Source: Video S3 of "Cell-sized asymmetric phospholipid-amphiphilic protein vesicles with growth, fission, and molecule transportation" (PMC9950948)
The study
The authors build cell-free artificial vesicles by droplet transfer, designed with phospholipid (DOPC) on the outer leaflet and oleosin, an amphiphilic plant protein, on the inner leaflet. They test the vesicles' basic properties and their response to lyso-phosphatidylcholine (lyso-PC) micelles added outside. No living cells are filmed.

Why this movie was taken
It is the low-oleosin condition (0.28 μg oleosin in the inner solution used to make the vesicles; other movies use 3.92 μg). 16:0 lyso-PC micelles containing 0.14 mol % TopFluor lyso-PC were added to the outer solution (final lyso-PC 250 μM). Red is resorufin, a small dye loaded into the inner solution; green is TopFluor lyso-PC, showing where the labelled lyso-PC is. Single-panel confocal time-lapse, 60× oil lens, 121 frames. Scale bar 5 μm. The frame interval is not stated, and any label at the top edge is cropped and unreadable.

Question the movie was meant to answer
What happens, if anything, to the green and red signals and to the vesicle's size, shape and number after micelles are added at this oleosin amount?

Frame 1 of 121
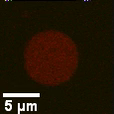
A single artificial vesicle holds a sealed water compartment behind a membrane designed to be asymmetric, with DOPC on the outer face and oleosin on the inner. In seeds, oleosin sits on oil bodies, anchored by a long hydrophobic hairpin with its amphiphilic arms on the surface. Here it is meant to stand in for the inner lipid leaflet, though at this low dose its coverage may be sparse; the frame cannot show that, since neither DOPC nor oleosin is labelled.

The vesicle is intact: resorufin fills the lumen evenly and drops sharply at the boundary, so the membrane is retaining even this small dye. Its nearly circular outline, about 7 μm across, fits a closed membrane with little slack area. TopFluor lyso-PC forms no distinct rim and shows only a faint haze outside, so little labelled lipid has detectably gathered on the membrane. Either the micelles have barely arrived, or the sparse label is still below detection.

The experiment challenges this membrane with single-tailed lyso-PC. In ordinary bilayers it enters the outer leaflet and crosses slowly, adding area to one side, which can bend, bud or permeabilise the membrane. A TopFluor rim would report uptake, loss of resorufin would report leakage, and changes in outline would report added area or altered tension.

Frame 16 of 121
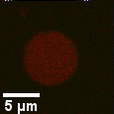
The vesicle did not visibly respond over this interval. Resorufin still fills the lumen evenly up to a sharp boundary, with at most a slight dimming that is hard to separate from noise or bleaching, so the membrane has not opened pores large or lasting enough to empty it. The outline stays nearly circular at about 7 μm, with no bud, tube or daughter vesicle.

TopFluor lyso-PC still forms no rim, but this is weak evidence against uptake: at 0.14 mol %, only about 0.35 μM of the 250 μM lyso-PC carries the dye. Some unlabelled lyso-PC may already be in the outer leaflet. A 1% gain in area would widen a sphere of this size by only about 35 nm, and if the volume stayed fixed, the extra area could hide in fine membrane undulations. The frames therefore cannot tell slow or early insertion from none, but they do rule out rapid lysis or gross remodelling so far.

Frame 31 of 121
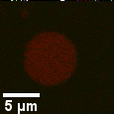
The vesicle still holds together as a sealed compartment. Resorufin fills it evenly, with no dye plume outside, and has dimmed only by some 5-8% since the start while the signal outside dims a little too, so the membrane has stayed closed to this small molecule as far as the frames can tell. TopFluor lyso-PC still forms no rim, and no bud or second compartment has appeared.

The vesicle's section is narrowing slowly but steadily, from about 7.3 to 7.1 μm since the start, with its outline still round. The change is small in any one frame, yet it continues frame after frame, so edge noise does not explain it. Lyso-PC insertion alone would add area rather than remove it, so real shrinkage would need the lumen to lose water, with surplus membrane stored in folds too fine to resolve or shed as lipid. A volume loss of about 9% should concentrate retained dye by a similar amount; resorufin instead falls slightly, although bleaching could hide the rise. A slow focal drift off the equator would narrow the section in the same way, and a longer steady trend could not separate the two.

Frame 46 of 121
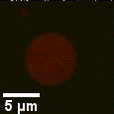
The vesicle remains a closed, resorufin-filled compartment, and its apparent narrowing has continued. The round section is now about 6.9 μm across, against roughly 7.1 μm before. The boundary is also a little softer, as it would be if the focal plane were sliding off the equator. A faint resorufin-positive object several micrometres away, present since the first frame, has meanwhile become easier to see, which also fits a changing focal plane. It is probably a small or out-of-focus vesicle, not a new daughter.

Resorufin is now about a tenth dimmer than at the start, with no concentrating signal, and the signal outside has fallen by a similar fraction. That shared loss fits bleaching or changing detection better than dye leaving the lumen, and an abrupt, lasting pore is still excluded.

TopFluor lyso-PC forms no rim visible in a single frame. Averaged around the margin and over several frames, however, a very weak excess has begun to appear, on parts of the circumference first. Labelled lyso-PC may therefore be starting to associate with the membrane. No bud or tube shows surplus membrane.

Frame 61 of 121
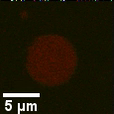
The vesicle still keeps its lumen sealed: resorufin fills it evenly and no dye escapes in a burst. Its section is now about 6.8 by 7.0 μm, so the narrowing goes on, though more slowly than in the previous interval. The edge has softened again and the small neighbouring object is clearer still, so a sliding focal plane remains the simplest explanation. Small departures from a circle come and go between frames. They could be undulations of a membrane gaining slack as lyso-PC adds area, but are no larger than the uncertainty of the soft edge.

Lyso-PC association with the membrane now becomes detectable. In any one frame TopFluor only tints parts of the margin, but averaged over neighbouring frames it follows the whole circumference, unevenly, and is about twice as strong as around frame 46. It has strengthened while the section was going softer, so sharper focus did not create it. The neighbouring object, still separate, also looks slightly richer in TopFluor. Labelled lyso-PC is therefore probably collecting on both objects, although inserted molecules and adsorbed micelles cannot be told apart.

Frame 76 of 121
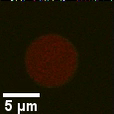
The vesicle's slow narrowing stops with an abrupt step: its section reached about 6.8 μm at frame 72 and is 7.0 μm at frame 73, while the edge becomes slightly sharper and resorufin a few percent brighter. In the same step the small neighbouring object disappears and the TopFluor haze outside drops slightly. One shift of the focal plane back toward the equator, or a pause for refocusing, explains these changes together, so most of the earlier narrowing was probably focal drift rather than water loss. The section is still about 4% below its first width of 7.3 μm, so some real shrinkage, or incomplete refocusing, remains possible. The neighbour had shifted by nearly 1 μm at frame 68 while the main vesicle hardly moved, so it was not attached; it probably left the optical section. Bursting or fusion cannot be excluded, but neither was seen.

TopFluor now outlines the margin as a thin, faint rim, uneven around the circumference. It was already strengthening before the step, and the wider early section showed no rim, so refocusing alone cannot account for it. Labelled lyso-PC is therefore probably accumulating on the membrane, though adsorbed micelles and inserted molecules would look alike. If it is inserting, the membrane has so far absorbed it without gross leakage, resolved budding or division.

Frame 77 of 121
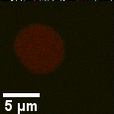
The vesicle stays sealed but moves abruptly: its whole body shifts about 2.3 μm in one frame, carrying its resorufin with it. The lumen is still evenly filled and about as bright, with no plume or trail, so this is transport of an intact compartment rather than lysis or fusion. Local flow or a stage jolt is the likeliest cause. Brownian motion would take roughly 20 s to carry a sphere this large so far in water, and the frame interval is unknown.

The section is now slightly smaller and less round, about 7.1 by 6.3 μm, with its long axis roughly along the direction of travel. A membrane with spare area, perhaps supplied by lyso-PC, could deform in flow, but motion during the scan or a change of focal plane could give the same outline. One frame cannot separate these; a lasting elongation would favour real slack.

TopFluor remains a faint, patchy rim, so this jump adds no evidence of further lyso-PC uptake.

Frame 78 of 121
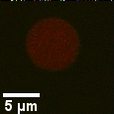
The vesicle regains its round form while still being carried about as an intact compartment. It moves another 2 μm or so, largely across the long axis it had a frame ago, and its section is now about 7.15 μm in both directions. The narrow shape was therefore transient and does not show lasting membrane slack.

The short axis widened by over 10% while the long axis barely changed. A simple elongated body relaxing at constant volume should have shortened lengthwise, and refilling with that much water in one frame is unlikely. Scan distortion during motion or a brief off-equator section now explains frame 77 better than deformation in flow, though hidden vertical stretching remains possible.

Resorufin stays even, about as bright and sharply bounded, so even repeated displacement has not visibly breached the membrane. TopFluor remains faint and patchy at the margin, adding no evidence of further lyso-PC uptake, and no bud or daughter has appeared.

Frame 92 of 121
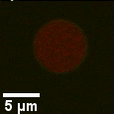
The membrane now carries more labelled lyso-PC while the vesicle stays sealed. By frames 88-92 the TopFluor rim is about 40% stronger than just after the jumps and stands out around the whole circumference, though more on one side. The section is about the same size and equally sharp, so refocusing does not explain the gain. A faint rim can still mean substantial uptake: if a tenth of the outer-leaflet lipids were lyso-PC, only about 0.014% of that leaflet would carry the dye. Adsorbed micelles would look the same.

Resorufin remains even and only slightly dimmer than at frame 78. The signal outside declines with it, so bleaching or detection explains this as well as any leak. The section stays round at about 7.1 μm, with no bud or daughter, so any added lipid has caused no resolvable remodelling.

The abrupt jumps have given way to a slow, mostly one-way drift of about 1 μm over 14 frames, which fits weak residual flow or stage drift rather than a membrane response.

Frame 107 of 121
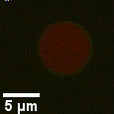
The membrane's rim of TopFluor lyso-PC keeps strengthening, by nearly half over this interval, and follows its whole circumference. The rim coincides with the edge of the resorufin-filled lumen, as expected for label on the membrane itself, and the section has kept its size, so refocusing is an unlikely cause. This makes gradual accumulation of lyso-PC the best reading. At 250 μM, lyso-PC is far above its usual critical micelle concentration of several micromolar, so micelles and free monomers could keep supplying the outer leaflet. Inserted molecules and adsorbed micelles still look alike.

The vesicle remains round at about 7.1-7.2 μm across, with no bud or daughter resolved. Any net gain in area must be small, hidden in fine undulations, or already lost: in phospholipid liposomes, lyso-PC in the outer leaflet makes daughter vesicles of only 20-30 nm bud off (PMC10598287), which would be invisible here. Resorufin is even and about a quarter dimmer than at the start. The signal outside has fallen almost in step, which fits bleaching or changing detection better than a leak, and no large, lasting pore has opened. The vesicle drifts another 0.7 μm or so without deforming, as expected for passive transport.

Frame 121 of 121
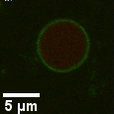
Lyso-PC now gathers on the membrane much faster. The TopFluor rim begins to climb steeply at about frames 111-112 and by frame 121 is more than three times as strong as at 107, continuous though brighter on one side. TopFluor-bearing specks, probably micelle clusters or lipid aggregates, show faintly near the vesicle from about frames 116-118 and are plentiful by 120-121. A denser lyso-PC supply was therefore probably arriving. Optics cannot separate inserted molecules from adsorbed micelles or assign a leaflet.

Resorufin dims faster over the same frames, but until frame 120 the signal outside falls with it in the same relation as before. That shared loss points to bleaching or detection, since a leak would dim only the lumen. At 121 the lumen alone drops by about a fifth in one frame, just as the vesicle shifts by 0.3 μm and its edge softens. This could be the start of leakage or a change of focus; one frame cannot tell. In phospholipid liposomes, lyso-PC drove budding without leakage (PMC10598287), so defects are not the only outcome to expect.

The vesicle stays nearly round, but its rim narrows from about 7.1 to 6.8 μm, most of it in the last two frames, through loss of membrane or volume or a section off the equator. No bud, division or collapse is resolved. At this low oleosin dose, the movie ends with a strongly labelled, standing membrane whose leakiness is unproven.

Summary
The vesicle is a water compartment enclosed by a membrane designed with DOPC outside and sparse oleosin inside. Lyso-PC added outside can adsorb as micelles or insert into the outer leaflet, where its single tail adds area and can loosen packing. Times are frame numbers, because the interval is unknown.

Through about frame 30 the membrane held resorufin and showed no TopFluor rim. A very weak excess at the margin then appeared, detectable only by averaging at 33-48, surrounding the vesicle by about 60 and faintly visible by 76. The section narrowed steadily from 7.3 to 6.8 μm by frame 72, then stepped back to 7.0 μm at 73, so focal drift was probably the main cause. At 77-78 the intact vesicle was abruptly carried about 2 μm per frame, probably by flow or a stage jolt. The rim strengthened steadily through 107, then climbed steeply from about 111, with TopFluor-bearing specks nearby by 118-121. Resorufin dimmed slowly, then faster, with the signal outside falling alongside until 120; only at 121 did the lumen drop alone. The vesicle stayed nearly round, showing that lyso-PC can gather on this membrane without gross collapse.

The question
The movie answers this partly. TopFluor lyso-PC goes from no rim (frames 1, 16) through a faint one (61-92) to a clear, continuous rim (121). Resorufin falls overall, but mostly together with the signal outside, so leakage is not shown; the last-frame drop is suggestive at most. The shape stays nearly round apart from a transient distortion at 77. The section is about 7.3 μm at the start, 7.0-7.2 μm for frames 78-119 and 6.8-7.0 μm at 121, and focus may account for these changes. Number stays at one main vesicle, with no resolved budding or division; the small neighbour, present from frame 1, vanished between 72 and 73, probably by leaving focus.

The companion movies add context. The oleosin-free liposome at the same lyso-PC dose also gains a slow, then accelerating rim, with specks at the end, and stays round without dividing. Both 3.92 μg oleosin movies show strong deformation and separation into several vesicles. This low-oleosin vesicle resembles the oleosin-free one, but one vesicle per condition, and a movie that ends while the rim is still climbing, cannot establish an oleosin threshold.

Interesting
1. Lyso-PC association is slow, then accelerates. The same time course without oleosin makes late micelle arrival likelier than an oleosin effect, and the nearby specks agree. Early insertion easing further uptake remains possible. Resorufin dimming speeds up at the same frames, so a longer interval between late frames could also exaggerate the acceleration. Rapid perfusion with measured outside TopFluor and a readable clock would separate these.

2. Resorufin falls without clear leakage. Lumen and outside dim together, as they also do in the oleosin-free movie, where the ratio between them hardly changes. Bleaching or changing detection is the simplest cause. The sudden lumen-only drop at 121 could be defects opening or a focus change. Dextrans of several sizes, a resorufin-only control and photobleaching recovery of the lumen would test this.

3. Lyso-PC gathers without visible extra area, whereas the vesicles richer in oleosin change shape dramatically. Here it may be mainly adsorbed micelles, hide in undulations, or be shed in daughters too small to see; in phospholipid liposomes, lyso-PC releases 20-30 nm vesicles without leakage (PMC10598287). More oleosin may change how the membrane relaxes the stress between its leaflets. Confidence is low, because one section cannot give total area. Labelled DOPC and oleosin, z-stacks and micropipette aspiration would distinguish these.

